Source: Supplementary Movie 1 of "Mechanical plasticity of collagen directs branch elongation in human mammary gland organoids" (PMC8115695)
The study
The authors grow organoids from single primary human basal mammary epithelial cells, taken from breast reduction tissue and seeded in floating collagen type I gels. They film the organoids to study how the cells and the surrounding matrix interact mechanically as the organoid develops.

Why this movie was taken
It is part of the basic description of organoid growth, with no inhibitor treatment described, filmed from about day 7 of culture. Nuclei are labelled with the live DNA dye sirDNA, and fluorescent beads embedded in the gel serve as tracers of matrix displacement. Two panels show the same field: left, a transmitted-light view (not named in the paper, judged from the frames); right, fluorescence in greyscale, in which the organoid's nuclei and the small dots scattered through the gel (the beads) both appear white. Frames are 10 min apart; the printed clock runs from 0 to 1350 min. Scale bar 100 µm.

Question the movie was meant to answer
What, if anything, changes over time in the organoid's shape, in the positions of its cells, and in the positions of the beads around it?

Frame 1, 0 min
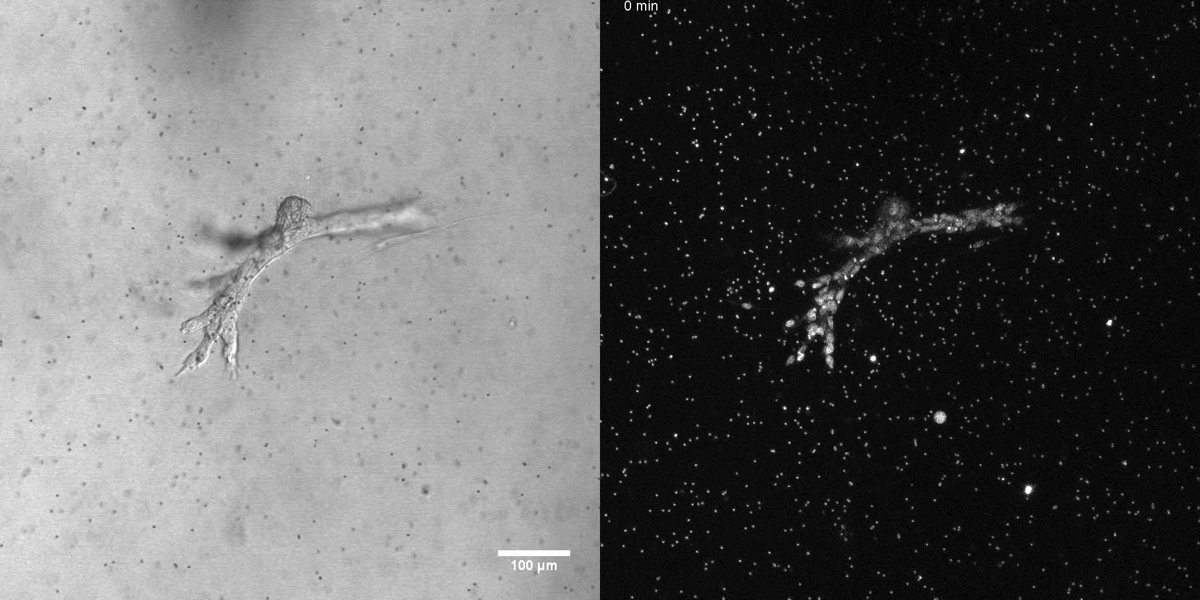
A single human basal mammary cell has proliferated into a branched, multicellular organoid, now at about day 7 and apparently in its elongation phase. In such organoids, cells at the branch tips extend protrusions, grip collagen I through integrins and pull with actomyosin, while cells behind them divide and migrate along the branch. Because the gel floats, collagen can yield, and from other work pulled fibres can align and stiffen, guiding further invasion. The sirDNA-labelled nuclei will show whether cells travel within branches, and the beads whether the matrix is drawn in or pushed away.

At this moment the organoid has a rounded central body with two main arms. One is a compact arm, roughly 175 µm long, with several nuclei across its width, many elongated along its axis. The other splits into slender fingers ending in pointed tips, where nuclei lie nearly single file, as expected for narrow, invading leader regions. Blurred branches beside it show that the organoid also extends out of the focal plane, so some seemingly detached nuclei may belong to those branches. A thin, spindle-shaped cell with its own nucleus lies alongside the compact arm. No lumen is evident. The beads are scattered through the gel, but one frame cannot reveal matrix displacement or tension.

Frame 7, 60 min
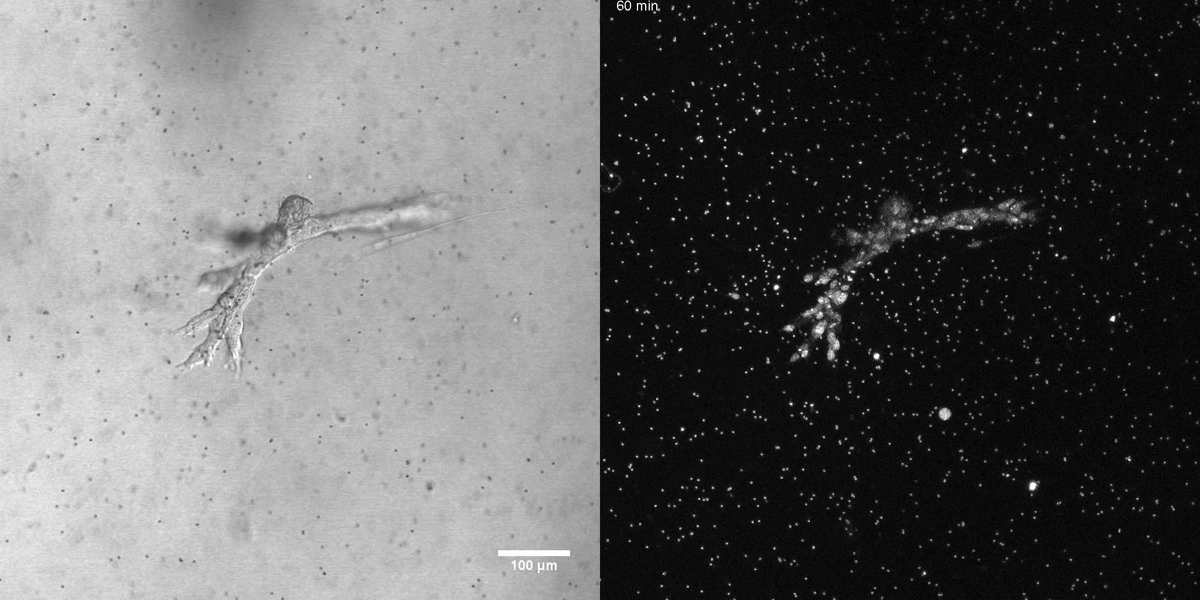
The organoid is already drawing collagen inward while its leader cells probe it. Beads on opposite sides approach each other by about 4-6 µm, and the gel within roughly 150 µm loses about 1.4% of its area, which uniform drift cannot produce. Actomyosin pulling through integrins is the probable cause, though general shrinkage of the gel could add to it.

The compact arm gains ground. Its foremost nuclei lie roughly 10 µm further out once shared drift is subtracted, probably because its cells migrate along the branch; a change of focus could account for part of this.

The fingers differ. The blunt outermost finger sharpens into a spike and its leading nucleus follows about 12 µm outward, so there the cell body already moves behind the protrusion. The finger beside it withdraws its pointed protrusion within the first 10-20 min and sends out thin processes again from about 30 min, yet its tip nucleus, like that of the innermost finger, barely advances. These protrusions are probably testing adhesions.

The spindle-shaped cell beside the compact arm sends a fine process past the arm's tip without carrying its nucleus forward. A separate elongated cell to the side of the fingers moves its nucleus roughly 20 µm away from the organoid.

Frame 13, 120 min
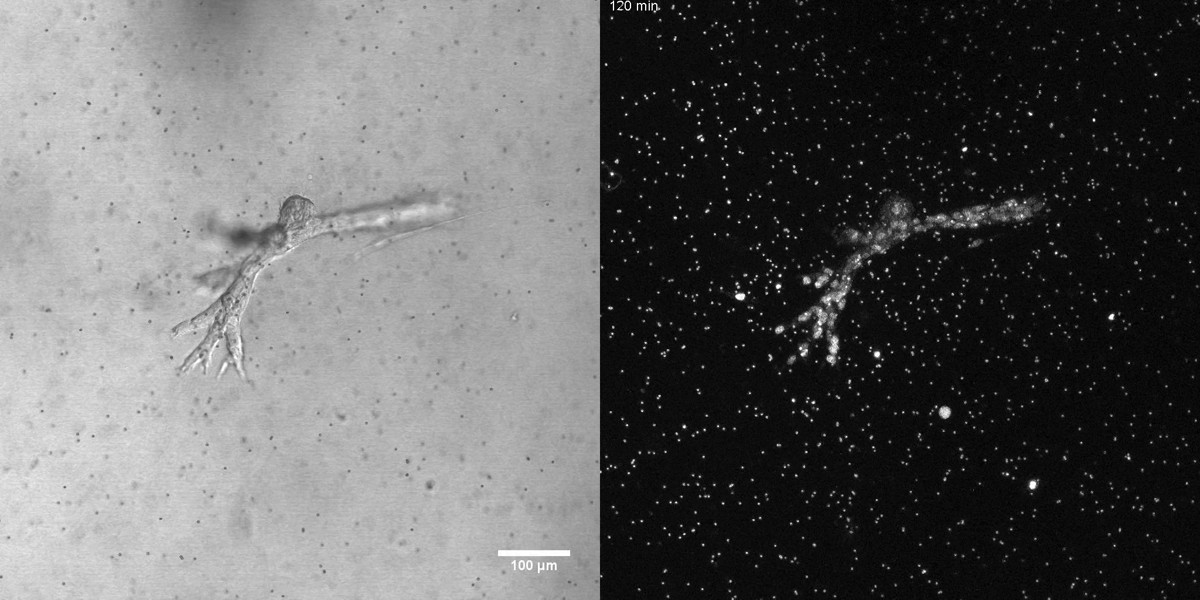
The organoid's cells keep following their protrusions in the outermost finger. Its leading nucleus moves steadily outward, about 12 µm in the hour, while beads beside it creep a few micrometres the other way, so this cell migrates through the gel instead of riding on it. Its adhesions probably hold well enough for actomyosin to pull the nucleus forward. The finger beside the fork advances less, and its nuclei line up more clearly in single file.

Cells in the compact arm keep invading together, and the tip gains about 10 µm. Its leading nuclei, split into two prongs at 60 min, close into one blunt group, though a focus change could contribute. Nuclei at the fork also rearrange while the rounded body almost stays put, so growth comes mainly from the branches.

The isolated elongated cell beside the fingers stops crawling: its nucleus turns compact and brighter by 80-90 min and settles slightly nearer the organoid. It may be rounding up, dying or entering division, but no division is seen by 120 min.

The inward pull on the collagen continues at a similar rate. Beads on opposite sides approach by another 3-5 µm and the nearby gel loses about 1.2% of its area, so the cells advance against matrix that is moving toward them.

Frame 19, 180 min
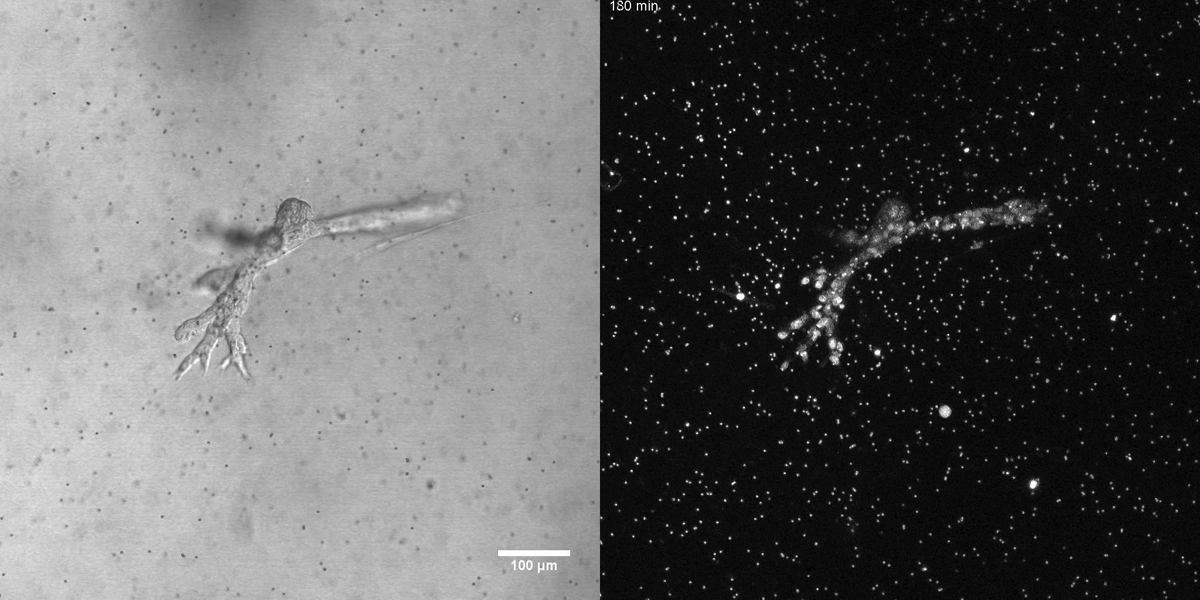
The organoid's fingers trade places as leaders. The outermost finger, which led the previous hour, stalls: its leading nucleus only swings sideways, while its pointed end becomes thick and blunt. Its leader cell has probably lost some front adhesions, so cortical contraction rounds it up. The adjacent finger now takes the advance. Its leading nucleus moves roughly 12 µm outward, behind a thin process reaching into the collagen, so protrusion and nuclear movement are coupled there. The finger nearest the fork's inner side mostly reshuffles its tip nuclei without net gain.

The compact arm also slows, its front nuclei gaining only a few micrometres, although nuclei inside it still shift outward. Invasion is therefore intermittent and locally controlled, rather than a uniform push from the rounded body, which instead shifts about 6 µm toward the fork.

The isolated cell lateral to the fingers shows faint thin extensions on both sides of its bright nucleus, so it is probably alive and spread in the gel.

The collagen keeps converging, now mainly across the fork: beads beyond the fingers and beads on the far side of the body approach by about 6 µm, and the nearby gel loses about 1% of its area. Contraction of the organoid probably draws both the gel and its own body together.

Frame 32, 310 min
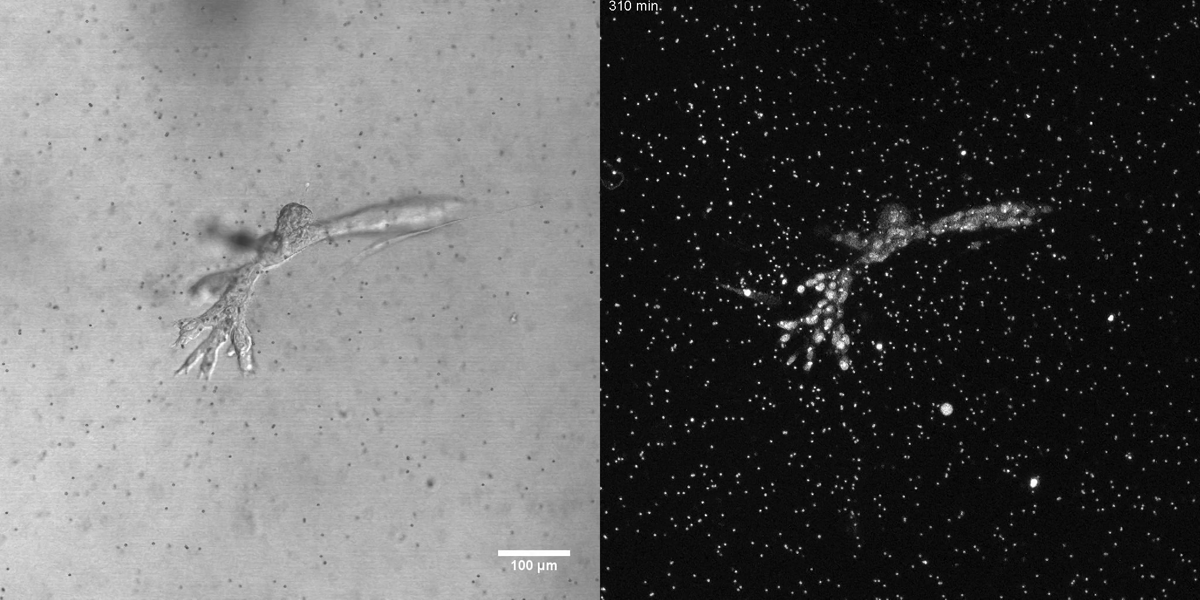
The organoid now pulls collagen in hard. Beads beyond the fingers and beads on the far side of the body approach each other by about 17 µm, beads beyond the two ends approach by about 13 µm, and the gel within roughly 150 µm loses about 4.5% of its area, most of it between 240 and 300 min. The compaction is greatest close to the organoid and weakens with distance, as expected if integrin-coupled actomyosin contraction is the source. In other cohorts, too, cells invade collagen by dynamic pulling (PMC4499882). The rounded body is drawn about 6 µm toward the finger side.

The fingers hold or advance against this incoming matrix. One prong of the middle finger carries its leading nucleus about 15 µm outward, while its neighbouring prong falls back about 10 µm. The innermost finger gains ground by about 240 min, then broadens and blunts. The outer finger makes little net gain, through lost grip or by riding with the gel. Nuclei spread across the fork. The compact arm gains about 10 µm, mostly by 240 min, and its tip tapers.

The isolated elongated cell beside the fingers shifts about 10 µm inward, much of it together with the surrounding beads, so it is probably carried by the gel.

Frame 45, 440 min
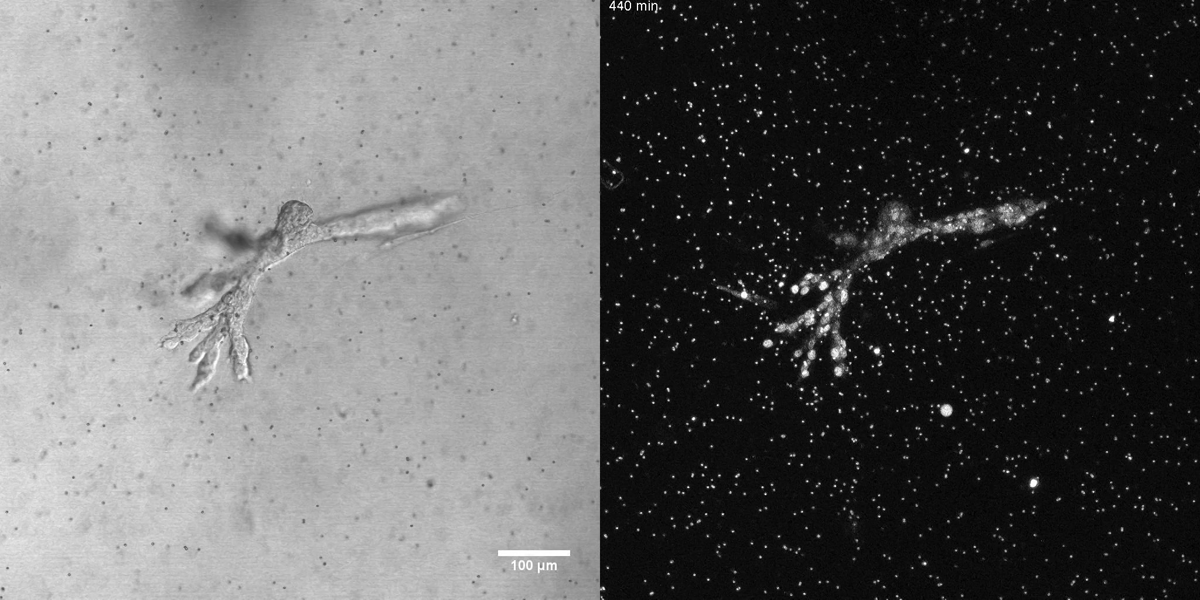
The organoid's inward pull on the collagen now partly relaxes. Between about 310 and 410 min the nearby gel regains roughly 1-1.5% of its area, and beads beyond the fingers and on the far side of the body separate again by about 4 µm, only part of the earlier approach. Probably contraction eases and the gel recoils elastically, while the part that stays compacted suggests lasting deformation or persisting tension. Beads beyond the two ends do not separate. By 440 min the pull is starting again. The isolated elongated cell moves about 5 µm outward with its surroundings, so it is probably carried.

The fork shifts outward and its neck lengthens and thins. The longest fingers gain roughly 10 µm, some of it shared with the recoiling gel.

In the outer finger, the leading nucleus of the lower prong changes state between 330 and 350 min: it becomes round, compact and brighter, moves 10-15 µm outward and stays undivided. The cell has probably rounded up at the tip, perhaps without letting go of the finger.

Cells in the compact arm regroup behind a tip that slips back several micrometres, while the neighbouring spindle cell's nucleus advances about 10 µm.

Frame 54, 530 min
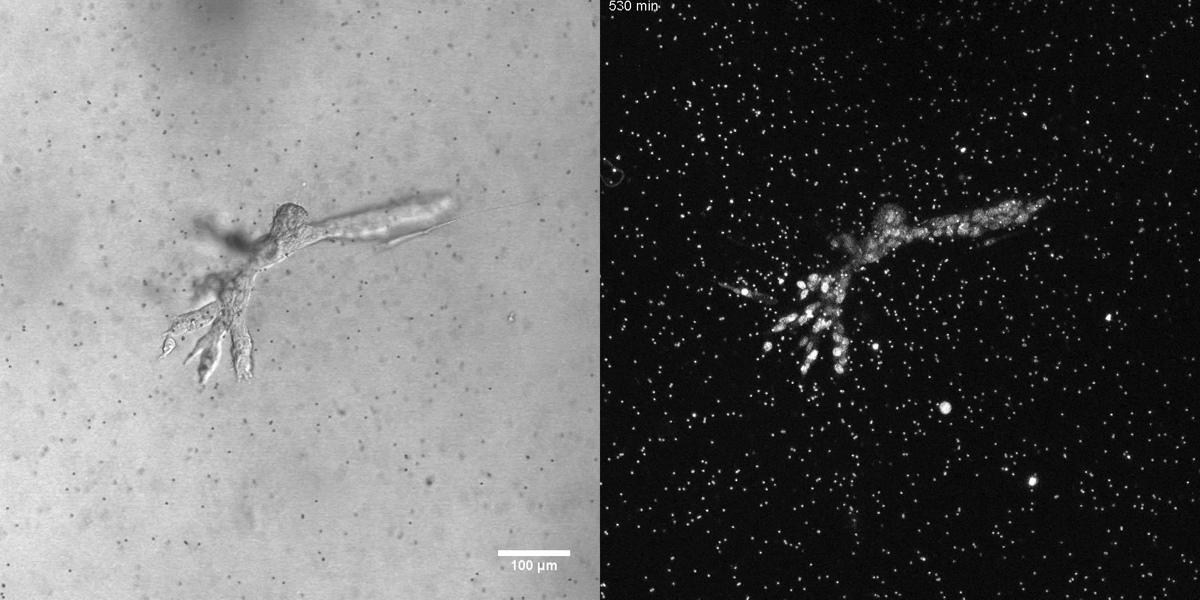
The organoid contracts again, and its own tension visibly deforms it: the rounded body shifts about 7-8 µm toward the fork. The fingertips and the compact arm's tip stay nearly fixed, so the neck shortens while the arm lengthens slightly from its base. Contraction of neck cells between anchored branches probably does this, although release of stored tension in the arm would look similar.

The collagen is drawn in from all sides at the same time. Beads beyond the fingers and on the far side of the body approach by about 9 µm, beads beyond the two ends by about 10 µm, and the nearby gel loses about 2.8% of its area, more than undoing the previous recoil. The fingers thus pull as well as the arm.

The round leader nucleus of the outer finger retreats about 12 µm by 460 min, pauses, then returns outward from 500 min. It ends in that finger's tapered tip, as expected for a leader cell that loses and regains its grip. The stable tips nearby suggest that the cell itself moved.

Nuclei in the compact arm spread more evenly along its length behind the stationary tip, consistent with continued cell rearrangement, though focus also changes there.

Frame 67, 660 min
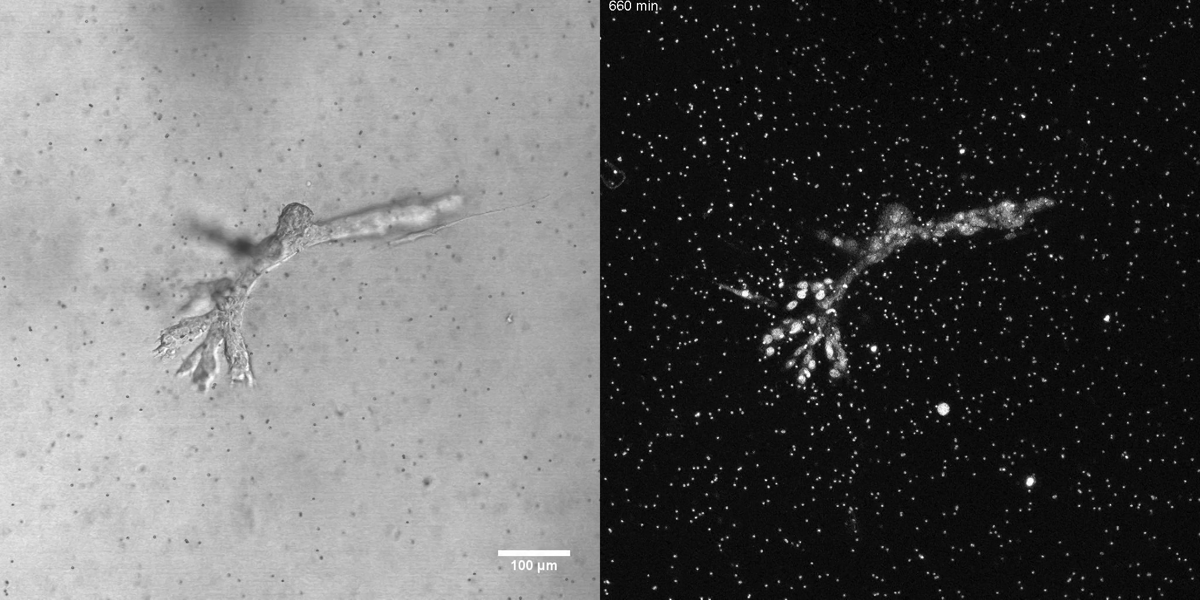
The organoid's two ends now advance apart, stretching the neck between them. The neck shortening seen at 530 min reverses: the rounded body shifts about 8 µm toward the compact arm, leaving a thin neck with few sharp nuclei. The arm tip gains about 10 µm, nearly all by about 600-630 min, so its cells probably pull the body after them, though easing contraction in the neck would look similar.

The collagen is still being drawn in, now mainly along the organoid's long axis. Beads beyond the arm and beads lateral to the outer finger approach by about 6 µm, against about 3 µm across the fork, and the nearby gel loses about 1.5% of its area. The advancing tips therefore move out while pulling matrix toward themselves.

The spindle cell migrates fast: its nucleus moves roughly 30 µm along the arm, behind a straight process reaching far past the tip.

In the outermost finger, the leader nucleus dips inward by about 8 µm and returns, while a follower closes up behind it. The middle finger's leading nucleus gains 10-15 µm. In the short, partly defocused branch beside the fork, one nucleus leaves the row and moves about 12 µm outward.

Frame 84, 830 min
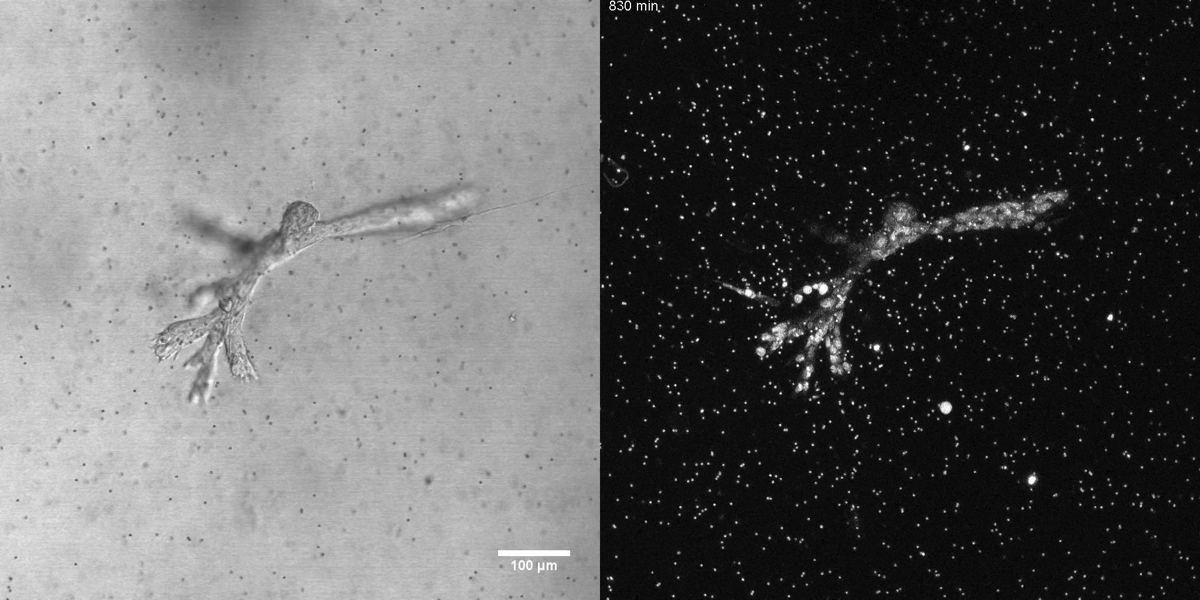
The organoid's branches take turns invading. The finger cells move first: the round leader nucleus of the outer finger goes 10-15 µm outward by 720 min and then holds, while the middle finger's leader gains about 15 µm by about 770 min and then stalls. The innermost finger falls back a few micrometres and stays blunt, so the fingers spread apart instead of extending together.

In the short branch beside the fork, the leading nucleus makes a full excursion: it moves roughly 17 µm farther out by about 770 min, standing alone between this branch and the outer finger, then returns about 25 µm to the row by 830 min. Neighbouring beads do not follow it, so the cell itself goes out and is drawn back, probably through cell-cell contacts.

The compact arm lengthens only slightly until 770 min, then its tip gains about 12 µm by 830 min. Before that surge, nuclei fill its narrow front and pack more evenly, so followers probably migrate forward and support the leaders, though focus also shifts. The spindle cell keeps pace, its nucleus moving about 35 µm along the arm.

The rounded body shifts only about 4 µm toward the arm. Inward movement of collagen slows: the nearby gel loses about 0.5% of its area and opposite beads approach by 1-4 µm.

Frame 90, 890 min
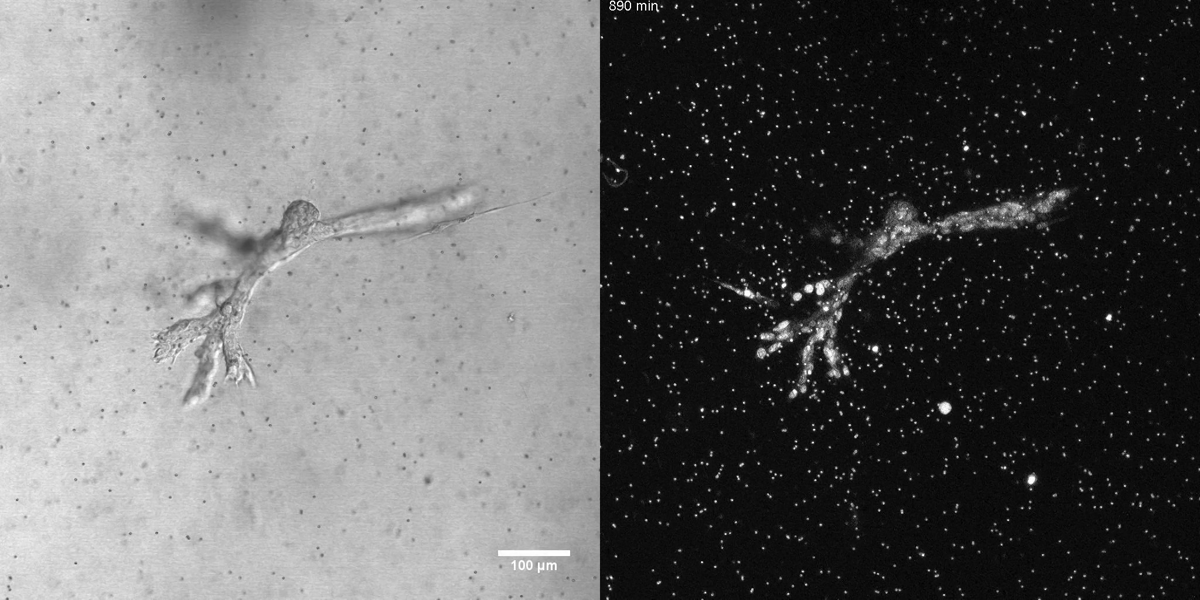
The organoid's middle finger takes the lead again, its cells turning from two prongs into one broad front. By about 860 min its notched tip has filled into a smooth, blunt end, and its leading nucleus ends roughly 10-12 µm farther out after drift is subtracted, angled toward the outer finger. The front cells probably let one set of protrusions win, so traction and the nucleus follow one path, though a focus change could hide a prong. The tip stops gaining after about 870 min.

The innermost finger shows the opposite state: its blunt end opens into several thin processes from about 850 min, yet its nuclei barely move. Its cells are probably testing collagen adhesions without pulling their bodies forward yet. The outer finger's leader nucleus holds still.

After its surge, the compact arm nearly stalls, but its front narrows to a few nuclei, as if a small group now leads. The rounded body stays put, and nearby beads show only shared drift, so no new matrix pull is evident.

